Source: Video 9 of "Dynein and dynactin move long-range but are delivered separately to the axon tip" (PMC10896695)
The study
The authors turn human stem cells into excitatory cortical neurons by inducing NGN2, tag dynein and its partner proteins at their own genes, and film them live in axons grown through microfluidic devices.

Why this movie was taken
It shows two components together in one line, made in human embryonic stem cells and filmed 21–23 days after induction. Dynein heavy chain (Halo-DYNC1H1) carries JFX 554 (200 nM), shown green; the dynactin subunit DCTN4 (DCTN4-SNAP) carries SiR-SNAP (1 µM), shown magenta. Dyes were added on the cell-body side and imaging was in the axonal compartment, to follow traffic towards the axon tip. Three stacked panels show the same field: DCTN4 (top), DYNC1H1 (middle), merge (bottom). Imaged at 4 frames per second, played at 20, and denoised with Noise2Void. No clock is printed; about half of the file's frames are repeats, so the real time per frame is uncertain. Which end of the image faces the axon tip is not labelled. Scale bar 20 µm.

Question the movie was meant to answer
How do dynein and dynactin spots move in the axon, and how does the movement of one relate to that of the other?

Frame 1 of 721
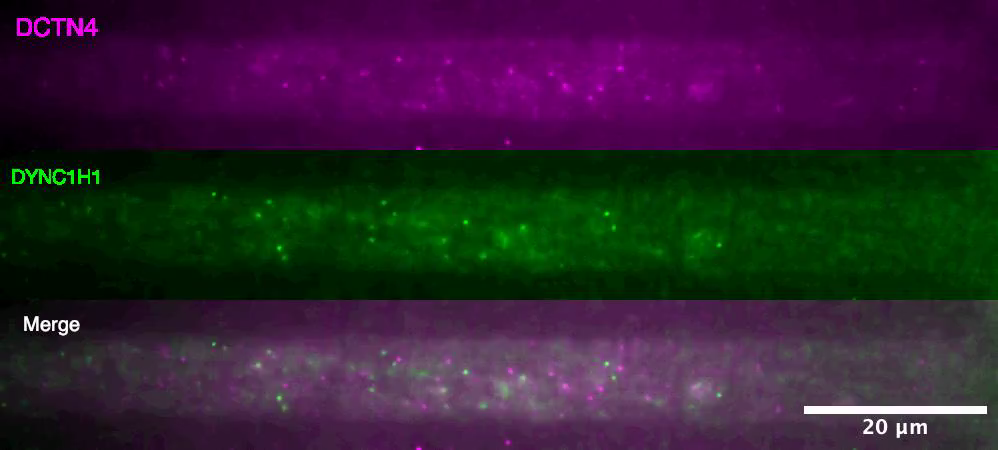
Dynein is the motor that carries cargo from the axon tip back to the cell body, walking toward microtubule minus ends. Axonal microtubules point their plus ends outward, so the motor must first be delivered to the tip, by kinesin-driven transport, slow transport or diffusion. From other work, dynein moves far only when dynactin and a cargo adaptor bind it. DCTN4 belongs to dynactin's pointed-end complex, and DYNC1H1 is the heavy chain that contains dynein's motor. Because dye was given on the cell-body side, the labelled molecules here should mostly have come from there, and the movie can test whether the two components travel together.

At this moment both proteins are spread as a haze through a band about 9 µm wide, probably several axons bundled in one microgroove, with discrete spots above it. The haze is probably soluble or unresolved complexes plus background. Many DCTN4 spots lack a DYNC1H1 partner, while several DYNC1H1 spots appear pale in the merge, suggesting some dynactin with them. Separate spots do not prove separate complexes, since labelling may be incomplete and overlap can be chance in a crowded bundle. A few broader patches contain both proteins, perhaps on larger organelles. One frame cannot show direction or shared movement.

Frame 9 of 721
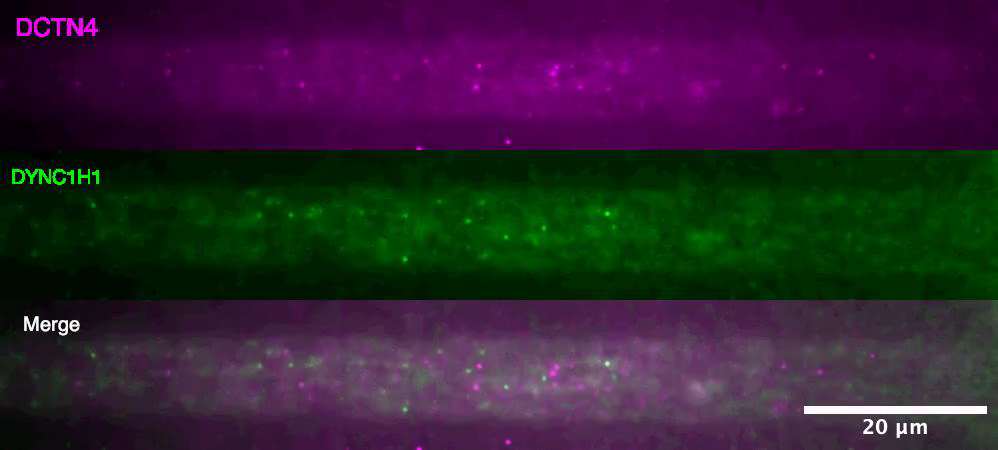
Dynactin and dynein are already being carried along the axons in one direction, while some dynein stays put. Taking the stated four images per second for the distinct images, this stretch lasts about 1 s. One DCTN4 spot in mid-bundle advances about 1.6 µm toward the persistent broad patch, and another beyond the patch covers about 4 µm the same way at roughly 3.5 µm/s. Neither has a clear DYNC1H1 partner. A separate broad DYNC1H1 patch also slides about 3 µm in this direction. Such steady one-way progress fits motor transport better than diffusion. The other DCTN4 and DYNC1H1 spots mostly turn over too fast to follow, through transport, diffusion or movement out of focus.

In contrast, one bright DYNC1H1 spot and several dimmer ones hold their places. DCTN4 coincides sharply with the bright one only at the end, so dynactin may merely be passing. These spots could be paused complexes or dynein bound to a stationary organelle. The persistent broad patch containing both proteins also stays fixed, favouring an anchored structure. A central DCTN4 cluster forms around a spot that was already there, without evident DYNC1H1.

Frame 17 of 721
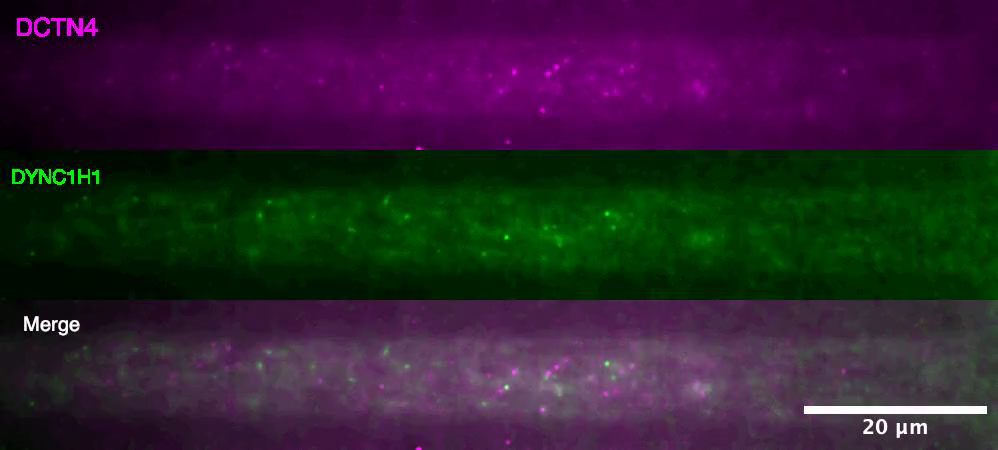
Dynactin is changing position faster than the brightest dynein spots, and some of it can be followed. Over this 1 s the mid-bundle DCTN4 cluster gives way to a different scatter of DCTN4 spots, including a short oblique row. One DCTN4 spot upstream begins a steady advance toward the broad patch at about 2 µm/s with no DYNC1H1 on it, and another creeps the same way at about 1 µm/s. Two DCTN4 spots outside the bundle, probably stuck to the substrate, stay put, so drift of the field cannot explain this. Motor transport at differing speeds fits best, although fainter spots may still be lost by diffusion or focus.

DYNC1H1 also turns over, but the bright stationary spot is not alone: at least two others hold position, one of them growing more prominent. These may be dynein tethered to microtubules or to stationary organelles. The DCTN4 that briefly coincided with the bright spot is gone, and it was probably passing by. The moving broad DYNC1H1 patch advances almost another 3 µm, whereas the persistent patch with both proteins stays in place. No compact pair is yet seen moving together.

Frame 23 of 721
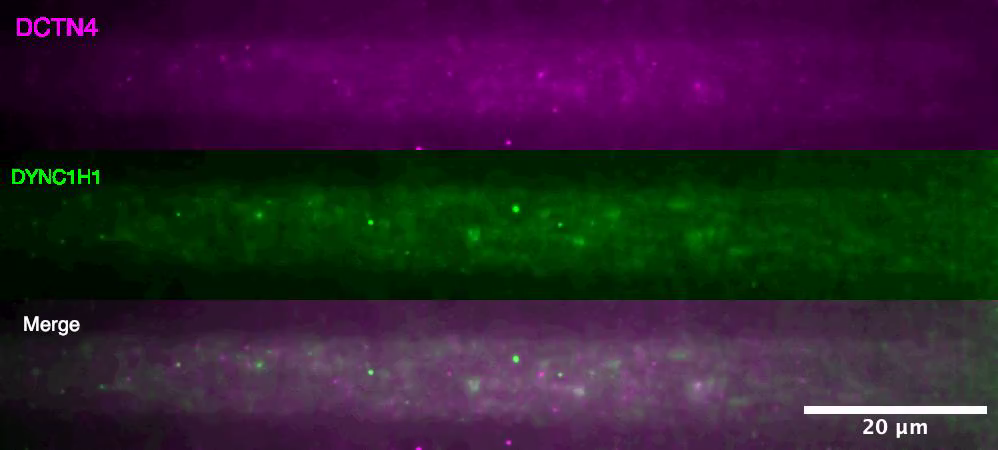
Some dynein and dynactin may now be moving together on one larger carrier. The broad DYNC1H1 patch in mid-bundle advances in every view toward the persistent broad patch, covering about 2 µm in 0.75 s, close to the 3 µm/s it has kept from the start. DCTN4 stands out over it in some views but not others, so dynactin is probably aboard in small or incompletely labelled amounts. Steady one-way progress fits motor transport better than diffusion, probably of an organelle. Because the axon tip is unmarked, dynein could be pulling it or riding as passenger on a kinesin-driven carrier.

Dynein's fixed spots come and go meanwhile. Two DYNC1H1 spots that had held position disappear within about one recorded image, through release, blinking or loss of focus. A brighter one appears just as abruptly and then stays put without a matching DCTN4 spot, so some dynein seems to stall or bind without detectable dynactin, though incomplete labelling could hide it. Most DCTN4 spots still turn over, but one in mid-bundle advances steadily the same way at about 3 µm/s.

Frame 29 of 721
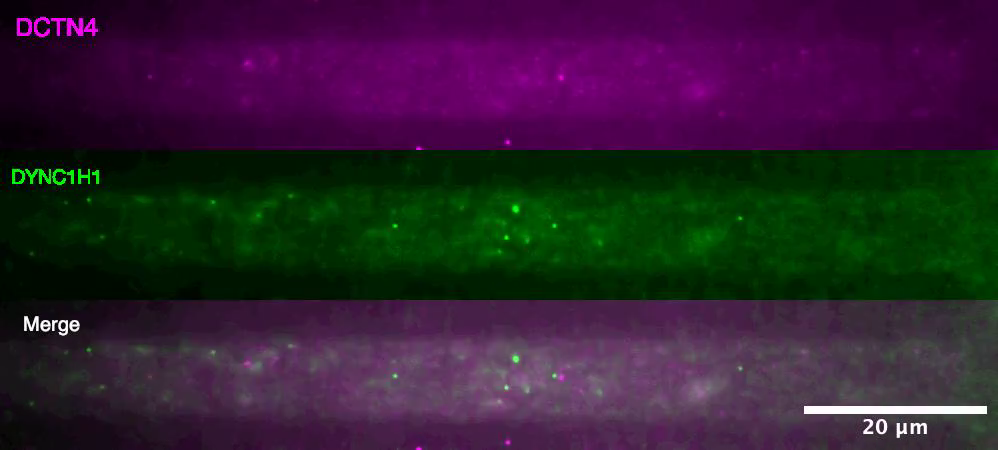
Dynein and dynactin now appear to travel along the axons separately, though in the same direction. The bright DYNC1H1 spot left of the stationary one advances about 2.6 µm in small, regular steps without a clear DCTN4 partner. A central DCTN4 spot covers about 2.2 µm the same way, roughly 1.5–3.5 µm/s for both, given the uncertain timing. Such regular one-way progress fits motor-driven transport better than diffusion.

The DCTN4 spot starts behind a DYNC1H1 spot, briefly overlaps one, then leads by nearly 1 µm. If this is one dynein spot, dynactin has overtaken it, so momentary overlap need not mean binding. Since dynein usually needs dynactin to move far, the unpartnered runner is probably a passenger on a kinesin-driven carrier heading outward, although unlabelled dynactin could be aboard.

The broad carrier advances another 2 µm the same way, fading, while the brightest DYNC1H1 spot remains stationary.

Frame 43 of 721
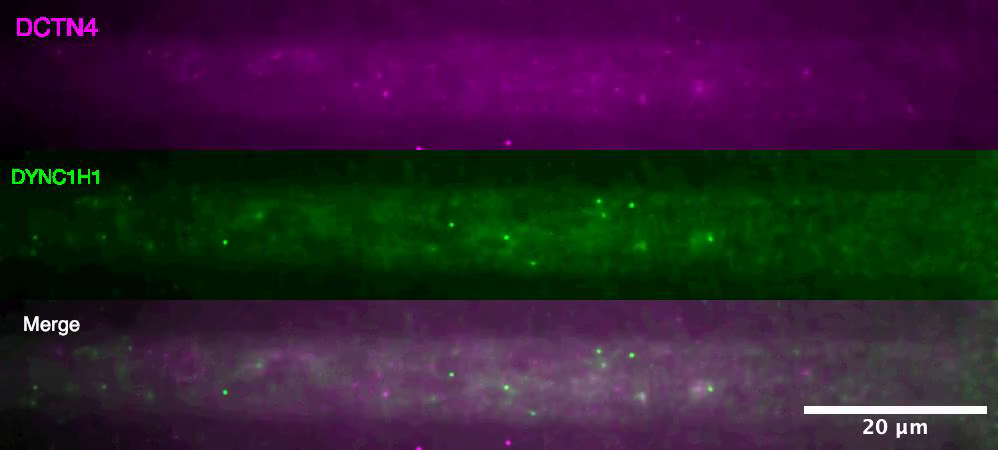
Dynein can run far here without detectable dynactin, and at two different speeds. The DYNC1H1 spot followed earlier advances another 6 µm or so in the same direction at about 3.5 µm/s, for a total run near 9 µm, and no DCTN4 spot accompanies it. A second DYNC1H1 spot crosses mid-bundle far faster, about 13 µm in 1.5 s, also without a lasting DCTN4 partner. Absolute speeds depend on the uncertain timing, but a more than twofold difference between particles in the same bundle does not, so they probably ride different carriers or motors. If this is outward traffic, dynein is probably a passenger on kinesin-driven carriers, though dim or unlabelled dynactin remains possible.

The brightest stationary DYNC1H1 spot vanishes abruptly, but the smaller one near it disappears and then returns at exactly the same place. Blinking or brief loss of detection can therefore mimic release, so the earlier disappearances are weak evidence that stalling is temporary. Another DYNC1H1 spot appears further along the bundle and barely moves. The patch containing both proteins persists, now with a compact dynein spot beside it, perhaps docked there or passing.

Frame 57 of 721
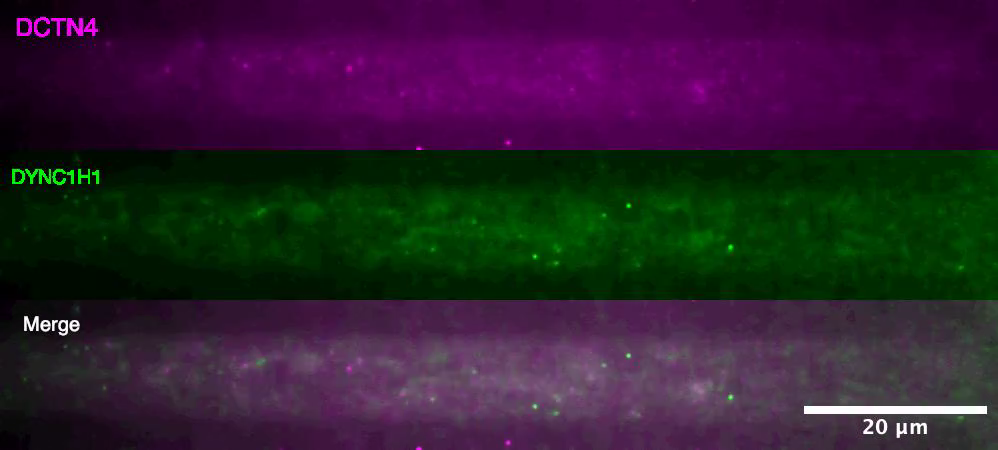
Dynein shows three behaviours side by side: some spots run, some stay fixed, and one creeps slowly the other way. Late in the interval, a DYNC1H1 spot in mid-bundle and another beyond the broad patch both step about 1.7 µm in the common direction within one image, about 7 µm/s at four images per second. The second can be picked up before the patch, so it probably ran past it. Neither has a clear DCTN4 partner at the end. A DCTN4 spot upstream covers about 7 µm the same way at 3 µm/s without DYNC1H1.

The brightest compact DYNC1H1 spot, which looks fixed at a glance, moves back about 0.3 µm in tiny regular steps, roughly 0.2 µm/s, with no DCTN4. Other dynein spots and the DCTN4 outside the bundle do not shift this way, so this is not drift. It is too slow for an ordinary dynein run and could be dynein on a slowly moving structure. Another dims, recovers and then vanishes, so its loss could be release, blinking or bleaching. Conversely, a small DCTN4 cluster lingers without matching dynein, so detectable dynactin can also pause alone.

The compact dynein spot beside the broad patch was soon gone, which argues against stable docking.

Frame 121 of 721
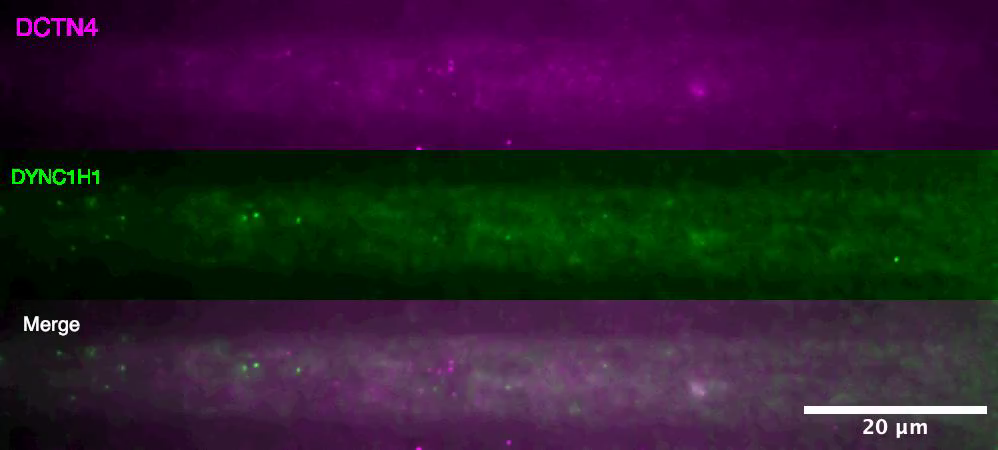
Dynein and dynactin can leave a place together and then be seen apart. Beyond the broad patch, a compact spot carries both DYNC1H1 and DCTN4, moves about 4 µm in the common direction at about 3 µm/s, pauses for about 0.5 s and restarts. DCTN4 is lost soon after the restart, while DYNC1H1 runs on, some 17 µm in all by the end. Dynactin may have detached, but it is also dimmer toward that end of the field, so bleaching or weak signal could explain it. Other runs follow the same direction with one protein detectable: DCTN4 mostly near 3 µm/s, DYNC1H1 also up to 7-10 µm/s at four images per second.

Against this traffic, the bright DYNC1H1 spot seen creeping continues back at about 0.2 µm/s, for about 1.5 µm in all over 8 s, and is then lost. Its slow constant pace is unlike a free dynein run and may reflect attachment to something being moved.

One mid-bundle DYNC1H1 spot flickers at the same place through these 8 s with no lasting DCTN4, as expected for tethering to a microtubule or stationary organelle. The broad patch with both proteins also stays fixed, so it is probably an anchored organelle or local accumulation.

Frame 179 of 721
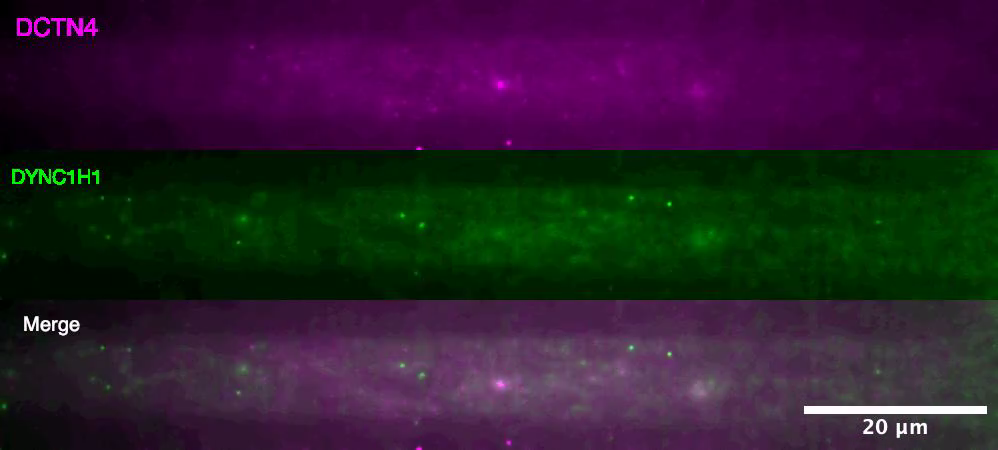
Dynactin arrives fast at a mid-bundle site and stops there, apparently with some dynein. A bright DCTN4 spot with DYNC1H1 on it races toward the broad patch, covering about 6 µm in 0.75 s with nearly even steps, then halts abruptly where a second, dimmer DCTN4 spot already sits. The resulting brighter spot holds within about 0.3 µm for the last 3 s. A stop this sharp suggests that the carrier met an obstacle, an anchored organelle or a microtubule end, or that its motor detached. Faint DYNC1H1 coincides with the DCTN4 at times during the stop, which suggests shared cargo rather than dynactin alone. Direct binding remains unproven. Before this, several DCTN4 spots run toward the site at about 3 µm/s without clear dynein.

The long-lived stationary DYNC1H1 spot lies nearly 1 µm beyond this stop and is no longer distinct at the end, through release, bleaching or blinking. Another DYNC1H1 spot stays fixed near the bundle's edge for the whole 7 s without evident DCTN4. Compact dynein also reappears beside the persistent broad patch, making repeated brief association there plausible. Most other spots turn over.

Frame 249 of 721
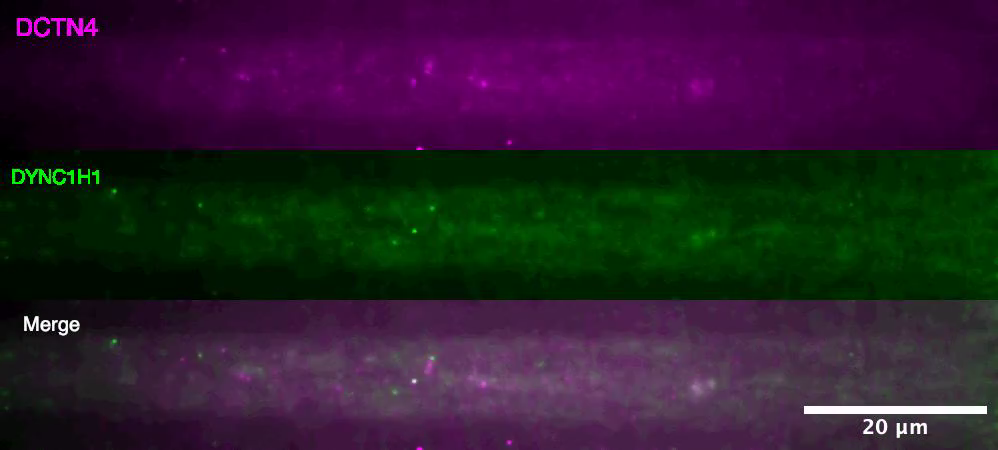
Dynein and dynactin now move together on one compact carrier. A sharp spot containing both DYNC1H1 and DCTN4 runs about 8 µm in the common direction at about 3 µm/s, and the two signals coincide in most images, fading together briefly in between. Chance overlap would not survive such a run, so they probably share a complex or vesicle, perhaps as kinesin cargo if this is outward. Pairing is not universal: another DYNC1H1 spot crosses 12 µm of mid-bundle at about 8 µm/s with no DCTN4.

The stopped DCTN4 spot holds for about 6 s and then moves against the traffic. It backs up about 1.7 µm at roughly 1.4 µm/s, returns to its stop, and backs up again by the end. Such back-and-forth fits opposing motors on one cargo, with dynein active at times. DYNC1H1 is seen on it only for an instant early in the first retreat, so most of any dynein doing the work is unlabelled or too dim.

The long-lived DYNC1H1 spot reappears at its old position before fading, so its earlier loss was probably blinking or lost detection, unless dynein rebound there. The fixed one near the bundle's edge is lost. The broad patch remains anchored and keeps both proteins.

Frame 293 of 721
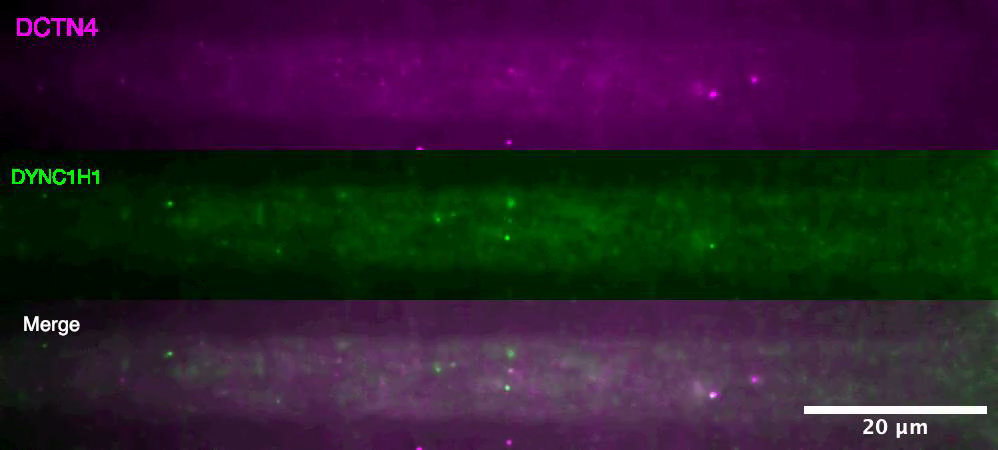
Dynein and dynactin run together, pause together and restart together. The co-labelled spot continues about 9 µm in the common direction at 3 µm/s, then holds still for 2 s with both DYNC1H1 and DCTN4 aboard, and finally sets off again, about 1.8 µm by the end, with both signals still coinciding. So they probably share a complex or vesicle throughout. If this is outward traffic, kinesin probably pulls it, and the pause could reflect opposing motors, an obstacle or brief motor detachment.

The DCTN4 spot that had stopped nearby goes the opposite way. It backs up a further 3 µm at about 1.3 µm/s, passing within about 1 µm of the oncoming carrier on a slightly different line, then lingers. Retrograde movement at this speed fits dynein, yet no DYNC1H1 is detected on it, so the active dynein is probably unlabelled.

Faster carriers also appear late on. One, with DCTN4 in every view and DYNC1H1 in about half, covers about 13 µm at 7 µm/s and is just passing the edge of the broad patch at the end, rather than binding there. Another DCTN4 spot appears abruptly beyond the patch and stays. Many DYNC1H1 spots lack DCTN4, so pairing is not universal.

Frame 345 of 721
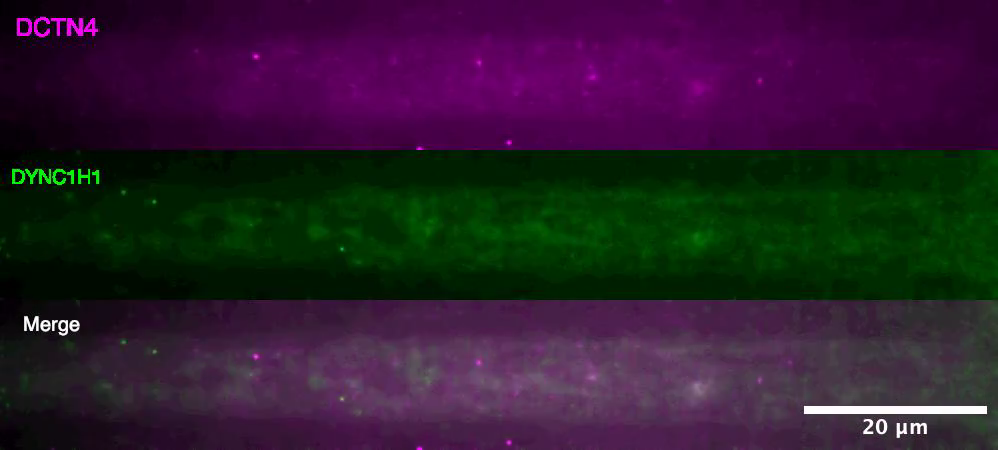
Dynactin now makes a long run without detectable dynein. One DCTN4 spot advances about 14 µm in the common direction over 6 s, slowing from roughly 3 to 2 µm/s, and no DYNC1H1 spot tracks it. This fits motor transport, probably as a kinesin passenger if outward.

Dynein makes its own run. A bright DYNC1H1 spot without DCTN4 covers about 29 µm the same way in just over 4 s, near 7 µm/s on average, with brief slower stretches and a gradual shift across the bundle. That is about three times faster than the long DCTN4 run, whatever the true timing, which favours different carriers or motors. Speed does not divide the proteins neatly, however: another DCTN4 spot without dynein covers about 18 µm at almost the same fast pace, close behind that dynein at one point.

The co-labelled carrier that had paused goes on for about 6 µm with both proteins, so some pairing persists. The co-labelled spot passing the edge of the broad patch also moves on, so it was never anchored there. A DCTN4 spot just past the patch holds still for 5-6 s without matching dynein and is then lost, showing that dynactin can pause alone.

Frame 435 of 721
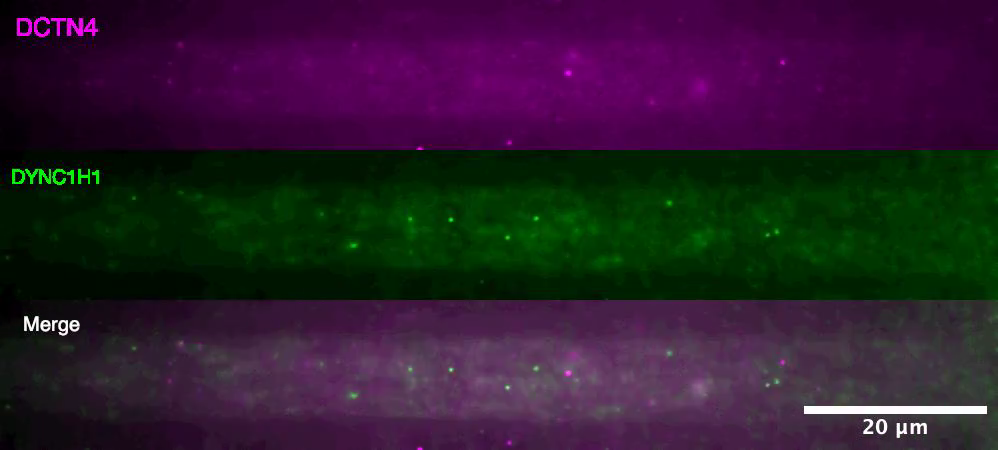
Dynactin can run extremely fast and far without detectable dynein. One bright DCTN4 spot enters upstream and crosses mid-bundle and the broad patch region in nearly even steps, about 55 µm in 5.5 s, or 10 µm/s at four images per second. No DYNC1H1 travels with it. It overlaps dynein once, as it passes a fixed dynein spot near the bundle's edge, and leaves that spot behind, so meeting dynein does not mean picking it up. This speed is far above common axonal vesicle averages of 1-1.4 µm/s in other neurons (PMC5132087), so either the carrier is unusual or the timing is off.

Dynein is caught at several separate sites without clear dynactin. One DYNC1H1 spot flickers at the mid-bundle site used since early on, as expected from blinking or rebinding. One in mid-bundle holds for the last 2 s, and another, before the broad patch near the bundle's edge, appears later and stays. A third holds about 2 µm past the patch for nearly 6 s, then moves off in the common direction at about 3 µm/s, still without DCTN4. Dynein can therefore go from stop to run without detectable dynactin joining it, as expected if a kinesin-driven carrier resumes.

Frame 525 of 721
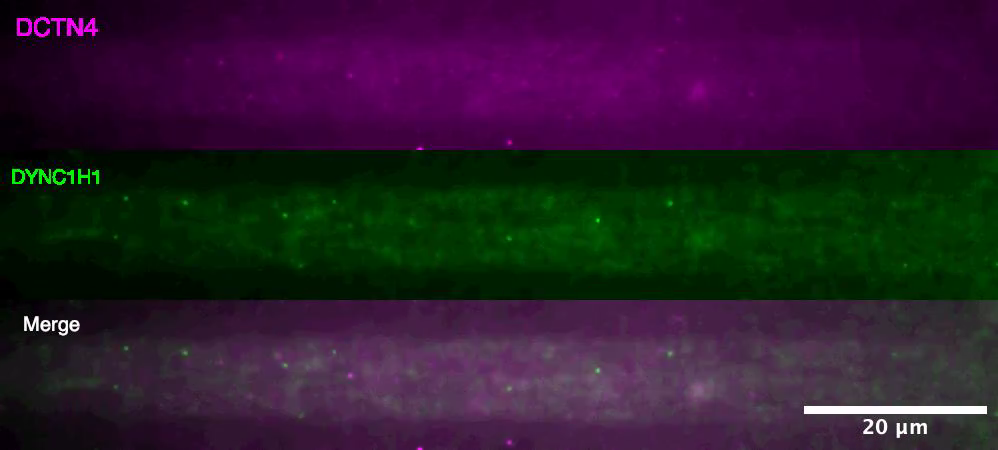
A moving dynactin spot reaches a paused dynein, and the dynein signal is lost at the next image. One DYNC1H1 spot has lingered in mid-bundle for about 11 s, wandering less than 2 µm each way with no DCTN4 on it. Meanwhile a DCTN4 spot without dynein runs about 14 µm toward it at 3.5 µm/s. They lie side by side and partly overlap for one image. The DYNC1H1 spot is then undetectable, while a fainter DCTN4 signal may continue the same way. Dynein could have been picked up, displaced or bleached, or the meeting could be chance on a crowded track. One event cannot show that dynactin restarts dynein. A DYNC1H1 spot appearing about 14 µm ahead shortly afterwards is too far away to be the same particle at any speed seen here.

The DYNC1H1 spot near the bundle's edge, before the broad patch, keeps its place throughout these 11 s without clear DCTN4, which strengthens the case for tethering. The flickering mid-bundle site again lights up, within about 0.2 µm of its old position, as expected from blinking or rebinding at a fixed site. Other DCTN4 and DYNC1H1 runs still go in the common direction.

